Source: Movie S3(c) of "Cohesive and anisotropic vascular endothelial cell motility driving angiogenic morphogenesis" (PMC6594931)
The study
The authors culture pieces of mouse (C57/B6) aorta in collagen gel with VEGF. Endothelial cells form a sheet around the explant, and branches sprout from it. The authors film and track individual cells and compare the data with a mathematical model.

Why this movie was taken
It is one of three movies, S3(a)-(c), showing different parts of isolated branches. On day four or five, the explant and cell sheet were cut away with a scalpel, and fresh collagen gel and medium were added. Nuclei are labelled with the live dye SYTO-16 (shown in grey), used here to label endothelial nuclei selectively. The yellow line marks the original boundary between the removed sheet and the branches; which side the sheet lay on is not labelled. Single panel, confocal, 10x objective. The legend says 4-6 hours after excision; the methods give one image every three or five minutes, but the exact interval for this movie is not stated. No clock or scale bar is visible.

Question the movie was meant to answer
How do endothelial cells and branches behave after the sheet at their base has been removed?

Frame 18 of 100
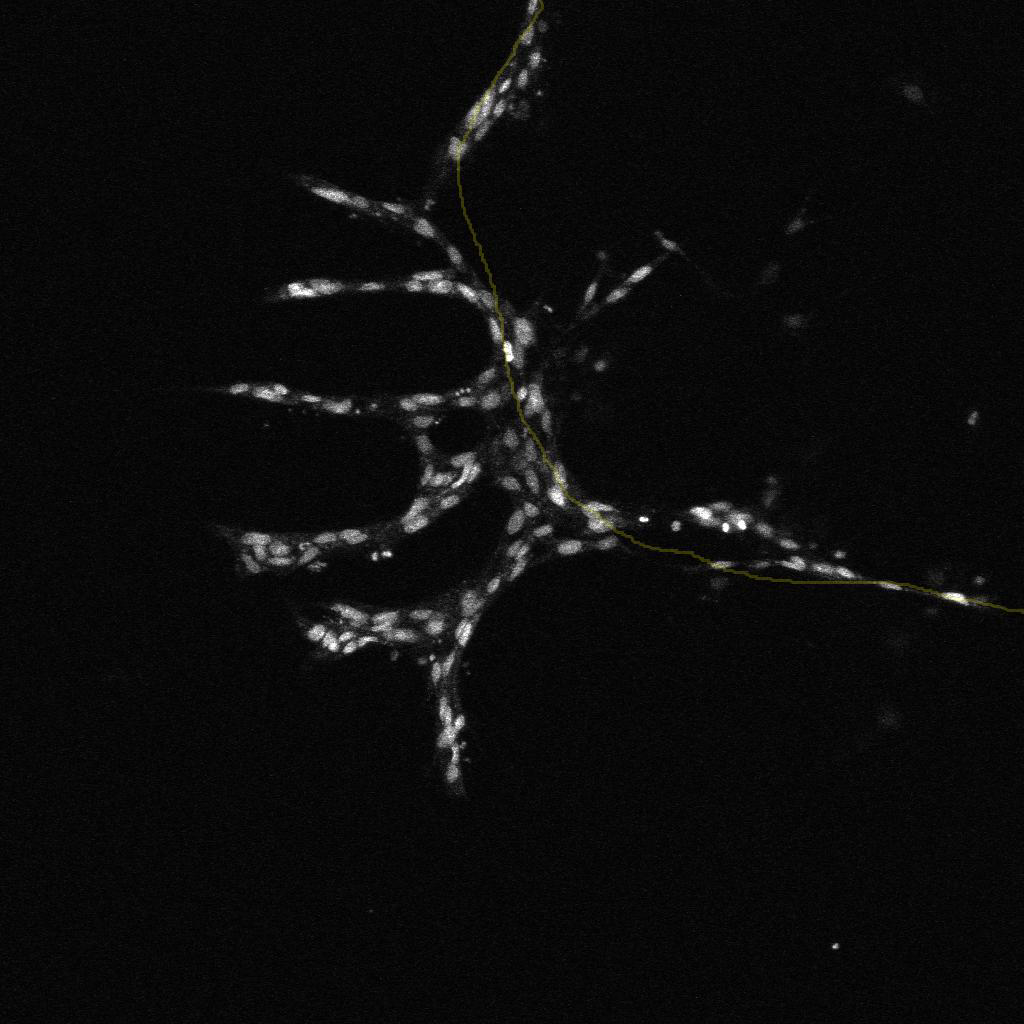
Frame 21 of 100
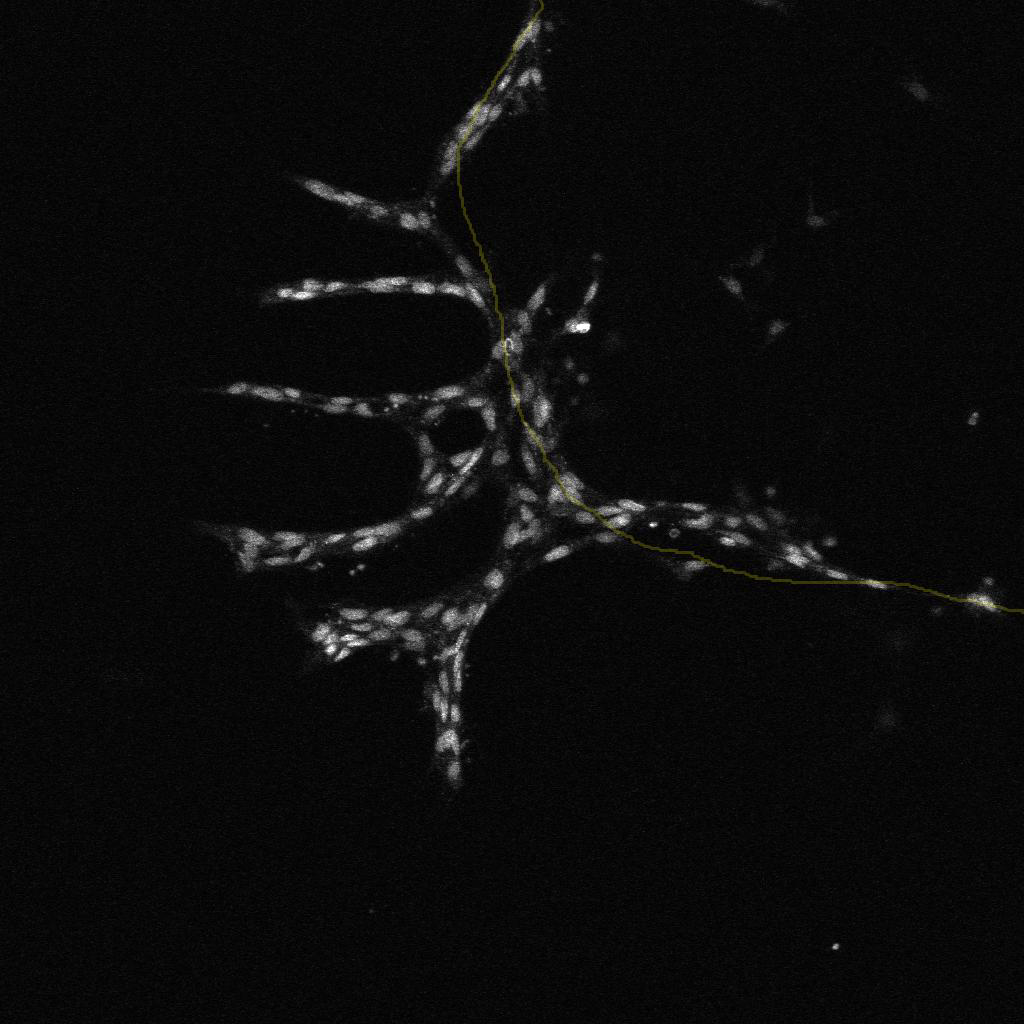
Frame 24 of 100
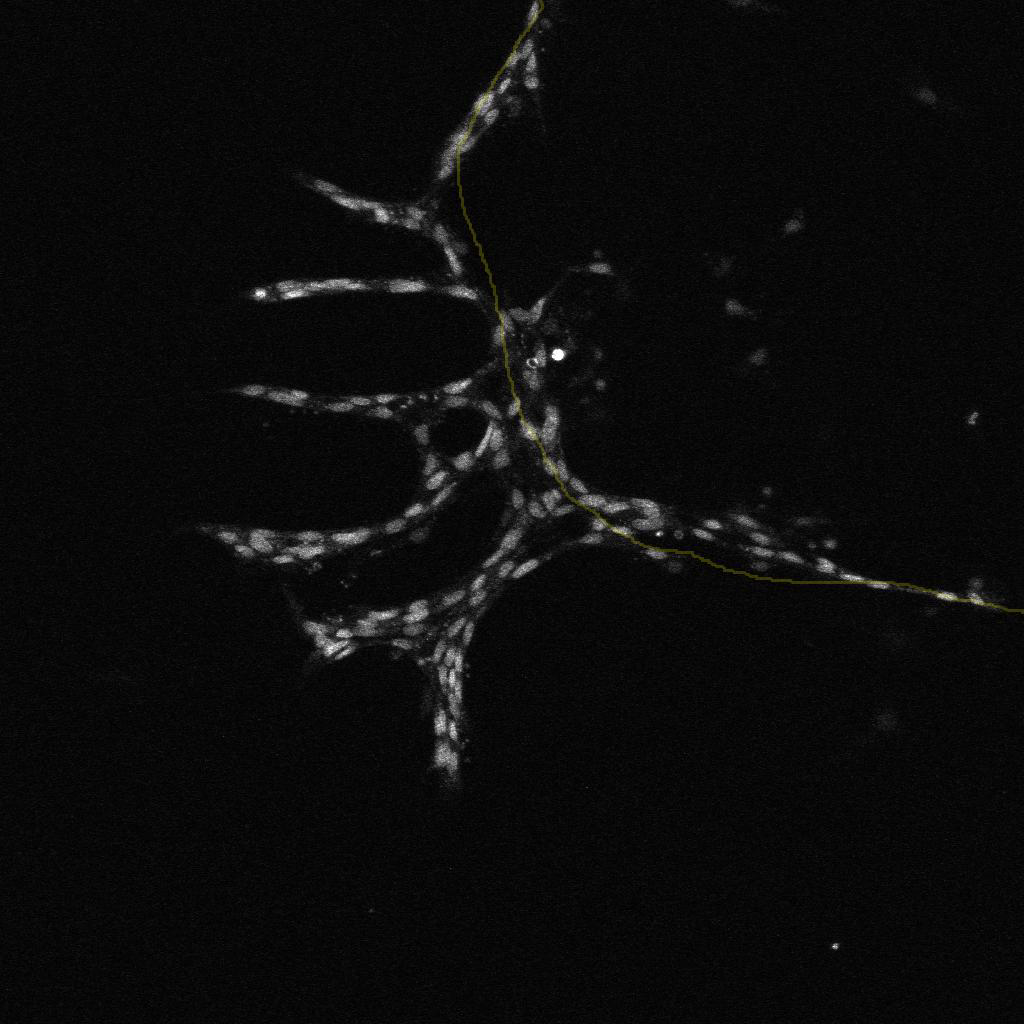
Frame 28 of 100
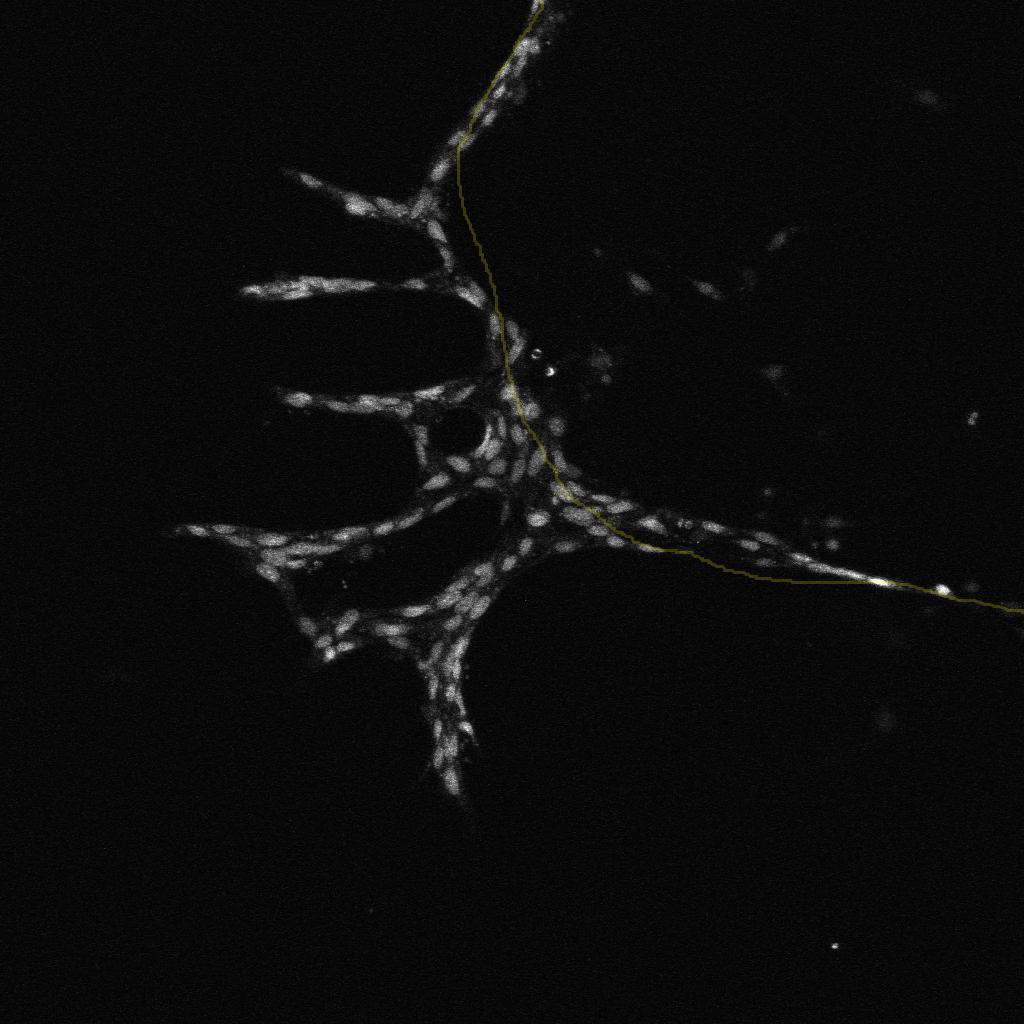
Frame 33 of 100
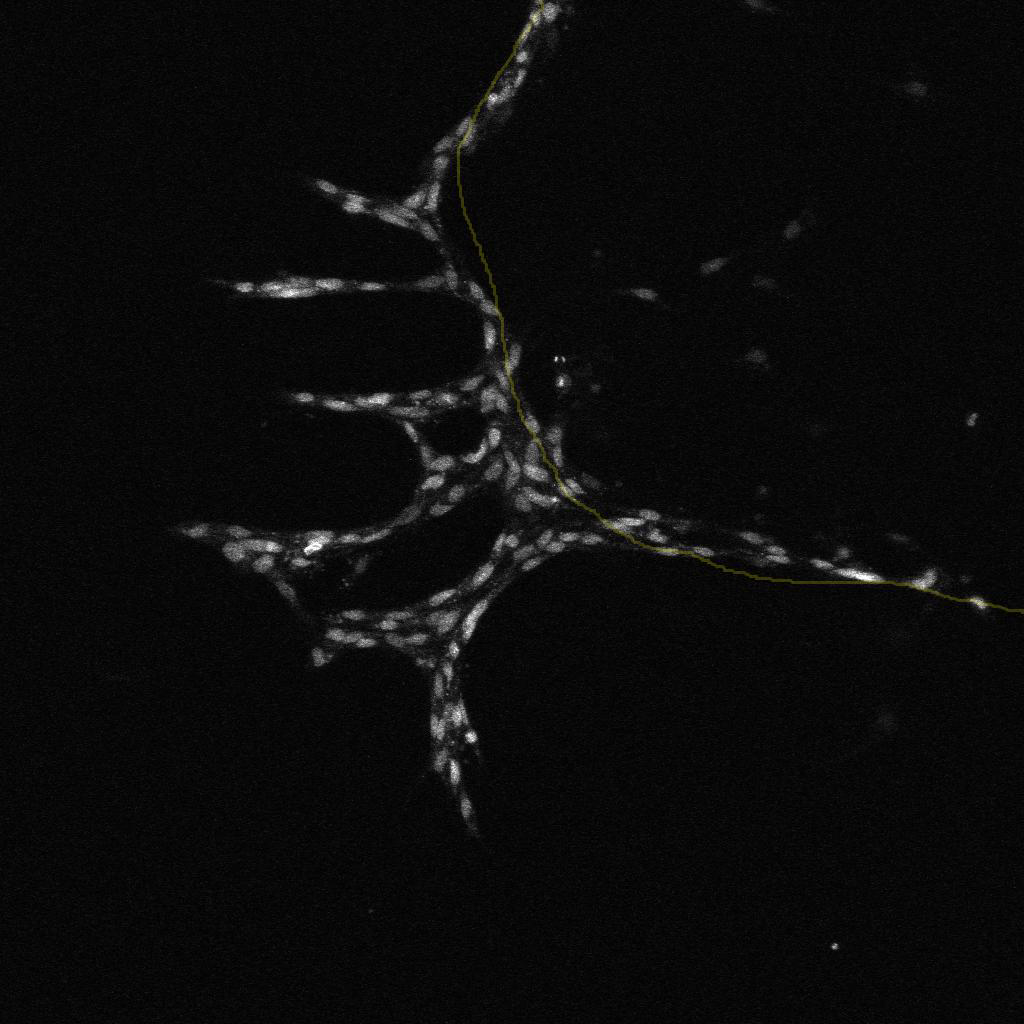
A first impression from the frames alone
Cells released from the failed sprout may live on alone, briefly in a row, and later lie in the path of a new sprout. Seen: as the first sprout collapses, its tip and side-path cells separate outward. Around frames 28-34 three faint elongated nuclei lie spaced along one line leading away from the hub, and one or more nuclei remain in that neighbourhood until the late sprout grows toward them. Inference: endothelial cells may change from collective to solitary migration, survive, and follow a shared track or mark a path for later sprouts. The cells could instead be fibroblasts, pericytes or macrophages; nuclear dye cannot identify them, and the sampled frames leave identity uncertain between steps.

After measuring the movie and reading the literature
One cell escapes a collapsing vessel sprout
When an early sprout collapses, one of its three tracked cells, possibly but not certainly a vessel-lining cell, is left alone in the gel and persists to the end of the movie, while the other two cells of the apparent row were not shown to come from the sprout and nothing supports a shared track or a guide for the later sprout.

The decisive tests, an endothelial marker, 3D imaging and ablation of the lone cells, cannot be run on this movie. Cell identity, death and any guiding role therefore remain untested.

After the endothelial sheet is cut away, the stump sends a short sprout into the cleared gel, and it fails. The first reader proposed that its cells were released, lined up on a shared track, and later marked the way for a new sprout. Only part of this holds.

One of three tracked sprout nuclei is released. Cell B lies in the sprout's side arm at frames 17-21, is bridged to a hub cell at 22-24, and is free from frame 25. I followed it to frame 100, resolving two close contacts by eye. It is the brightest gel nucleus in 74 of 75 frames, about twice the median of the others, but dimmer than most branch nuclei. An endothelial identity is therefore only somewhat likely. The other two sprout nuclei collapse to the base, round up and become very bright, probably dying.

The rest of the row has other histories. The apparent departing tip cell, A, was already a separate faint body beside the sprout from frame 9; its earlier origin is unknown. C belongs to a group of solitary cells derived from cells present at frame 1, one of which divides. The alignment is not special: some three gel cells are equally straight in 61 of 66 other frames. Nor do they move in file: A travels back towards B, and B stays about 30 pixels or more from A's earlier path.

The late sprout nears B, from 104 to 51 pixels, partly because B moves closer. A faint process briefly spans towards A. Since 28-58% of directions held a gel cell, one encounter is no evidence of guidance.

Other movies show solitary cells in 3 of 3 opened. A closer second look found a single bright cell leaving the hub in S3(a), without a sprout collapse. S3(b) shows an advanced cell rejoined by followers and a separating train; S4(a) shows a chain fragment breaking off.

The paper reports inward regrowth and non-endothelial neighbours, says isolated endothelial cells keep contact, and does not mention released cells. Fig. 4b shows undiscussed scattered dots; the images of Fig. S3 could not be opened. Independent pericyte movement and disconnection during pruning are known. What is left is two single-cell departures, in two movies, of unproven cell type.

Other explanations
1) All three row cells are released sprout cells: C's candidates pre-date the collapse, A is separate at f9-17; 3%. 2) A left the sprout or hub earlier, out of plane, before f9: not excluded; 20%. 3) B is a mural or other non-endothelial cell that was on the sprout: supported by its below-median brightness, opposed by its being twice as bright as other gel cells; 40%. 4) B remains tied to the branch by an unstained process: visible bridge breaks at f25 but a nuclear dye may miss it; 15%. 5) Shared track: A moves back and B keeps about 30 px or more from A's earlier path; under 5%. 6) B or A guides the late sprout: the tip advances towards B, but part of the approach is B's own movement and about half of directions hold a cell; needs ablation, cannot be run; about 5%. 7) Drift, splice or bleaching artefact: excluded by a check.

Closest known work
Nearest opened: PMC6045577 (passages), live pruning in mouse cornea by condensation, EC retraction and disconnection; same kind of break, but the described cells retract into vessels. PMC6770602 (passages): in mouse aortic rings pericytes move independently of ECs and divide, like the dim gel cells here; has identity markers, no EC release in the passages read. PMC3018482 (passages): microglia migrate towards aortic-ring sprouts and promote sprouting without contact; non-endothelial cells near sprouts are expected. PMC6594931 (source, opened): reports inward regrowth, not release. PMC4654812 and PMC8380458 seen only as search openings. Left as new: one sprout member left alone after collapse, with one related hub release in S3(a), identity unproven.

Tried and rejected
Shared track: velocities and path overlap, rejected. Row as special: rejected by random placement and by the movie's own other frames; detections include faint peaks, so 61 of 66 is for a threshold-based set. Tip-cell escape at f18-20: not supported. My earlier statement that B is nearly as bright as branch nuclei was too strong and is withdrawn. My earlier statement that S3(a) has no release was wrong. Automated track of A grabs B's peak at f61 and f81; judged by eye there. Late-sprout tip is threshold-based and jumps back at f86. First null analysis crashed, rerun. Searches found no matching report; openly licensed papers only, so absence is weak evidence.

